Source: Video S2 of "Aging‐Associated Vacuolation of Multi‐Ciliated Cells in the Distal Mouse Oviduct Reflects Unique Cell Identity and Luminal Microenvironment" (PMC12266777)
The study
The authors compare oviducts from young and aged female mice, looking at the epithelium, including its multi-ciliated cells, in different regions of the tube. They use tissue sections, ovary removal, single-cell RNA sequencing, slice culture and live imaging.

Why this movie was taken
To record cilia in living tissue for comparison between ages. By its caption number and the text, this is the young sample (2 months old); Video S1 is the 13-month-old one. The movie carries no printed label, so the age rests on the numbering. The distal end of the oviduct (infundibulum) was cut radially into pieces, held in warm medium between two coverslips with a 120 µm spacer, and filmed within 30 min at 37°C on a widefield microscope with a 20x objective. The image is greyscale, apparently transmitted light, with no fluorescent marker mentioned. One panel shows a tissue edge. Acquisition averaged about 400 frames per second, 2000 frames per recording; this file has 500, and its real duration and playback speed are not stated. No scale bar or clock.

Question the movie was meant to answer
What motion, if any, do the cilia along the tissue edge show, and at what rate?

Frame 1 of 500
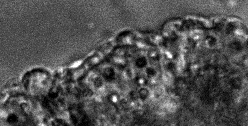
The infundibulum is the funnel of the oviduct that collects the ovulated cumulus-oocyte complex, and here a cut piece of its folded lining faces open medium. In the mouse, this epithelium is mostly multi-ciliated cells mixed with secretory cells. Each multi-ciliated cell carries a dense apical tuft of motile cilia anchored on basal bodies. Axonemal dyneins burn ATP to slide microtubule doublets past one another, and the 9+2 scaffold turns that sliding into bending. When neighbouring cilia beat in a common direction and in sequence, the surface drives flow and sweeps the complex toward the ampulla. The experiment asks whether these cilia still beat in freshly cut tissue, presumably from a young female, and how fast, for comparison with aged tissue.

The epithelium looks intact at its free edge, where contrast comes from refractive differences. Along the slope a thin band lies between an outer line and a darker inner contour, probably cilia lying over the apical membrane, although defocus fringes could contribute. The rounded domes may be bulging secretory-cell apices or blebs from cutting. Dark and bright bodies beneath are probably vesicles, droplets or nuclei. Single cilia are not resolved, and one frame cannot show whether they beat.

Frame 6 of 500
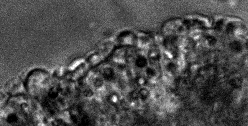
The cilia are probably moving: the layer over the free edge rearranges while the tissue beneath holds still. On the left flank of the lower dome, an outer boundary progressively peels away from the cell surface, and the space beside it fills with a faint, grainy layer. Along the slope the thin band also loosens and broadens outward, while the bright patch within it changes shape. Dark and bright bodies deeper in the cells stay nearly fixed, arguing against drift or whole-tissue contraction.

Dynein-driven bending probably swings flattened ciliary tufts up into the medium, although single shafts remain unresolved and stroke direction is unclear. Part of the dome's initial outline was therefore probably cilia pressed against it, not only the cell membrane.

If these are consecutive frames at about 400 per second, this spans roughly 12 ms. No cycle has closed yet, so neither regular beating nor its rate is established.

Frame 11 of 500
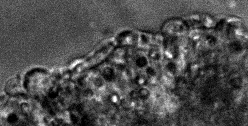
The ciliary layer keeps moving, and its tufts are probably at different points in their stroke along the edge. On the slope, the loose, grainy layer of the previous frame draws into a smooth outer line roughly parallel to the inner contour. This is what a row of cilia would show if they bent over together with their tips aligned. Beside the lower dome, the spread-out layer gathers into a rounded outline. On the upper lobe, the bright curved cap shrinks to a compact spot as a gap opens beneath it, probably as cilia change tilt and refract light differently.

Rounded outlines can therefore form within milliseconds, too fast for secretion or blebbing, so some domes called cell apices earlier may be envelopes of curved cilia. Deeper bodies stay in place, so the motion is local to the surface.

These differing phases are compatible with a metachronal wave, but no travelling front is visible. About 25 ms into the recording, if frames are consecutive, no cycle has clearly closed, so the rate remains unknown.

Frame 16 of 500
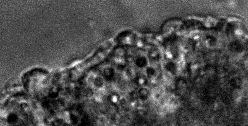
The ciliary tuft beside the lower dome has probably completed one full beat. Its rounded envelope sinks steadily, losing its outline until only a thin, grainy layer lies along the neighbouring surface, while the dome's own outer rim thickens outward again. By frame 15 the flank has returned to nearly the posture of frame 1, so the same cilia are probably starting their next stroke. A single view cannot separate power from recovery stroke within that beat. The inner edge of the dome's dark cap stays put, so a bulging cell may lie beneath.

On the upper lobe, the compact bright spot spreads and dims under a smoother outer line, while the layer in the dip before it becomes beaded, suggesting that cilia there also change tilt. The lobe and slope have not yet regained their first postures, so these tufts are either at other phases or slower. Deeper bodies barely move.

The cycle beside the dome spans about 14 frames, roughly 35 ms if frames are consecutive. One return is not yet a rate.

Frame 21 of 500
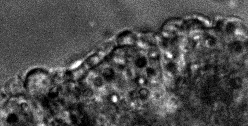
The cilia are now into a second beat, and neighbouring tufts do not keep the same time. Beside the lower dome, an outer boundary again separates from the flank and spreads into a faint, grainy layer over the neighbouring surface, as it did by frame 6. On the upper lobe, the dimmed spot is redrawn as a bright curved cap, also resembling frame 6. The slope, slower, is only now back near its frame 1 posture. Returns after roughly 14 frames at the dome, 16 at the lobe and 20 on the slope fit dynein-driven beating in separate tufts better than drift or blebbing. The dome itself keeps its rounded, dark-capped outline as the layer leaves it, supporting a bulging cell beneath the cilia, and deeper bodies stay put.

At 400 frames per second these cycles would mean roughly 29, 25 and 20 beats per second, but only about 7, 6 and 5 if this 500-frame file keeps every fourth of 2000 frames. One recurrence at each site does not establish regularity.

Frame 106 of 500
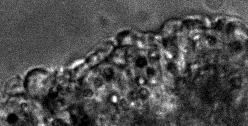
The multi-ciliated cells are still beating, so this is sustained motility and not a brief response. On the upper lobe, the cilia again pass from a compact bright spot through a spread band and a curved bright cap, then back to a compact spot, in about 16 frames. Along the slope, their outer line draws in and lifts away over 19 to 20 frames, and beside the dome the layer sinks and re-forms a rounded outline every 14. Each tuft therefore holds its own tempo: at 400 frames per second about 24, 20 to 21 and 29 beats per second, or 6, 5 and 7 if three of every four frames were dropped. In intact mouse oviduct, neighbouring ciliary patches also beat at distinct frequencies (PMC4538602).

Not every surface takes part. The hump between the slope and the fold, and the bulge at the near end of the upper lobe, keep almost still rims, so these are probably non-ciliated secretory cells or blebs, though their cilia could lie out of focus.

The dome keeps its dark cap and deeper bodies hold position, which argues against tissue contraction. Repeated dynein activity implies that ATP is still available. Effective fluid transport remains unproven: dark particles are moving away from the epithelium, but bulk drift could carry them.

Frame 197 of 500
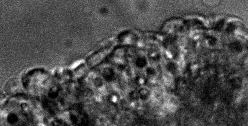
The multi-ciliated cells keep beating at an unchanged tempo. The ciliary rim around the dome's flank swings out, draws back to a tight curve, and swings out again after about 14 frames, as at the start (about 29 beats per second at 400 frames per second, or 7 if three of every four frames were dropped). The cap widens and tightens only on this flank, while its inner edge and the dome's top hold still, so the moving part is probably cilia resting on a bulging cell.

Deeper bodies have not moved, so the tissue remains anchored. In the medium, two dark particles have moved away from the epithelium by similar distances since frame 106. A third, smaller one left the ciliary rim of the slope at about frames 156 to 172 and is moving outward roughly three times as fast as they are. Uniform drift would not give such different speeds, so the beating slope cilia may have thrown it off, although particles at different depths in a chamber current could also differ. They move outward rather than clearly along the surface, so directed transport is still unproven.

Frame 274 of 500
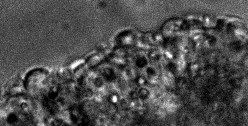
The multi-ciliated cells are still beating with no visible loss of stroke size, so the freshly cut tissue keeps its dynein motors supplied with ATP. Around the dome, the rim broadens, a layer peels off the flank toward the lower neighbouring cells, and a tight rim is left behind, with each posture returning after about 14 frames. The layer always peels outward and is never seen travelling back in this plane, as if its return stroke were out of focus or pressed against the surface. The bright patch on the slope dims and recovers more slowly, over about 19 frames. That is roughly 29 and 21 beats per second at 400 frames per second, or 7 and 5 if three of every four frames were dropped. The difference lies between tufts; neither has changed its own tempo appreciably.

The cilia are probably moving the medium too. The small particle shed from the slope has gone about three times as far since frame 197 as the larger dark particle still in view, and it slows as it leaves the ciliary rim. Uniform drift would not produce this, whereas cilia-driven shear could, although particles at different depths in a chamber current could also differ. Deeper bodies stay anchored, and flow along the surface remains undemonstrated.

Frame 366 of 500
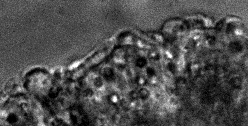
The multi-ciliated cells are still beating at a tempo within the earlier range, and the epithelium beneath them has not visibly changed. On the slope, the bright patch, probably cilia lying together at one tilt, stays broad, shrinks, then recovers after about 20 frames. That is about 20 beats per second at 400 frames per second, or 5 if three of every four frames were dropped. As the patch recovers, a bright streak higher on the slope extends down to join it. Neighbouring cilia may be changing tilt in sequence, but one cycle does not establish a metachronal wave.

The dome keeps its dark cap through this beat. A small dark body inside it favours a bulging cell apex over a purely ciliary envelope, although it comes and goes from view, probably as cilia above or below it change the light.

The particle shed from the slope is farther out and now moves at less than half its speed near frame 190; the two larger ones have left the field. Meanwhile a blurred, out-of-focus dark body above the hump creeps toward the epithelium. Opposite directions argue against one uniform drift and fit stirring near a beating surface, but depth is unknown and no flow along the surface is shown.

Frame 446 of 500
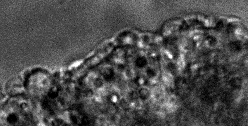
The multi-ciliated cells keep beating, and the epithelium shows no lasting change in how it is built or positioned. Beside the dome, the ciliary layer flattens and re-forms a similar rounded outline after about 14 frames, though its contrast is weaker than at the start. The bright slope patch thins and fades before recovering after about 20 frames. That is about 29 and 20 beats per second at 400 frames per second, or 7 and 5 if three of every four frames were dropped.

As the slope patch shrinks, a second bright spot appears within the upper lobe, then becomes diffuse as the patch recovers. The lobe does not quite regain its starting posture because it repeats every 16 to 17 frames, so these groups of cilia slide in and out of phase. No wave can be traced between them.

The rod-like bright body and dark bodies beneath stay anchored, so local axonemal bending remains the best explanation. The dome keeps its dark cap, favouring a bulging cell apex, with no sign of progressive blebbing. The particle from the slope has left the field, while the blurred body has drifted down almost to the hump. Directed transport remains undemonstrated.

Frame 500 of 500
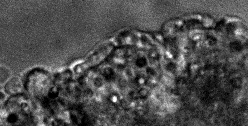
The multi-ciliated cells beat to the end of the recording, and cilia within the fold between the two lobes beat with them. A bright oblique streak forms over a few frames, running from the dip toward the rod-like body, while the rod stays anchored. A similar streak stood there about 20 frames earlier and others recur through the recording, so this is a repeated stroke, probably of a tuft inside the fold or on a surface facing the viewer, not a new event. On the upper lobe a bright streak appears, curves along the rim, then fades, while the slope's outer line lifts into a smooth arc. This asynchrony fits separate tufts at different phases and tempos.

Beyond the dome, the rounded ciliary envelope seen in every beat is joined by a separate faint, rounded body that has edged into view since about frame 455. It keeps its outline through several beats, so it is probably a drifting cell or bleb rather than cilia.

The cycles remain near 14 frames at the dome, 16 to 17 on the lobe and 20 on the slope: about 29, 24 and 20 beats per second at 400 frames per second, or 7, 6 and 5 if three of every four frames were dropped. Sustained beating is clear; directed transport and any age effect are not.

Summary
Multi-ciliated cells of the infundibulum normally drive fluid and help carry the cumulus-oocyte complex toward the ampulla. Dynein-driven bending of their cilia powers this, using ATP. Here, cilia along most of the cut epithelial edge beat throughout all 500 frames, about 1.25 s at 400 frames per second, or 5 s if only every fourth frame was kept.

By frame 15 the layer beside the dome has lifted, gathered, collapsed and begun again. Each tuft then holds its own tempo to the end: about 14 frames per cycle beside the dome (some 36 cycles), 16 to 17 on the upper lobe (30), and 19 to 20 on the slope and in the fold (25 on the slope). The slope drifts only between about 19 and 21 frames.

Beneath, the inner contour and deeper bodies stay anchored, so motion is local to the surface and ATP evidently remains available. The hump between slope and fold and the near bulge of the upper lobe have almost still rims; they are probably non-ciliated cells or blebs, unless their cilia are out of focus. The dome is probably a bulging cell apex with moving cilia on its flank. On the short stretch between the dome and the slope, beat phase shifts progressively toward the dome, but no edge-wide wave appears. A particle leaves the slope's ciliary rim near frame 160 and slows as it moves out, which suggests local stirring; directed transport is not established.

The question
The movie answers partly. Motion is clear: the ciliary layer lifts and collapses cyclically at every ciliated site, in every part of the recording. At 400 frames per second the rates are about 29 beats per second beside the dome, 24 on the upper lobe and 20 to 21 on the slope; if three of every four frames were dropped they are 7, 6 and 5. The unknown frame sampling is the main limit. Pieces of mouse oviduct kept at 35°C beat at 16.8 to 31.9 Hz, averaging 23 (PMC2887877), which favours the higher figures, but slower rates are reported in the living ampulla (8.4 and 3.9 Hz at two stages, PMC4538602), so this does not settle it. Single cilia are unresolved, so stroke direction is uncertain. One sample, whose young age rests on caption numbering, cannot show an age effect; Video S1, presumed older, repeats every 14 to 17 frames along its edge, so this pair gives no sign of slowing with age if both files were sampled alike.

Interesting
1. Neighbouring tufts keep steady but different tempos, from 14 to 20 frames per cycle, so they slip in and out of phase. Synchrony seems to hold within a tuft but not along the edge, as in patches of intact mouse oviduct (PMC4538602). Confidence in the different tempos is high; in the phase shift near the dome, moderate, since a swinging tuft could mimic it. En face phase maps over a wider field would test this.

2. The slope beat is lopsided on average: just beneath the bright patch the signal rises in about 8 frames and falls in about 11 to 12. Beside the dome, the layer is only ever seen travelling outward. Both could reflect unequal power and recovery strokes, or cilia crossing the focal plane. The asymmetry is moderately supported, its cause is not. Faster, higher-magnification imaging of single cilia with tracer beads would separate these.

3. The dome keeps its dark cap while the layer beside it rearranges, and a further faint rounded body edges in beyond it after about frame 455. The dome may be a secretory-cell apex or a cutting bleb; the newcomer is probably a drifting cell or bleb. Confidence is low. Membrane and acetylated-tubulin labels, PAX8 staining, and longer recordings could identify them.

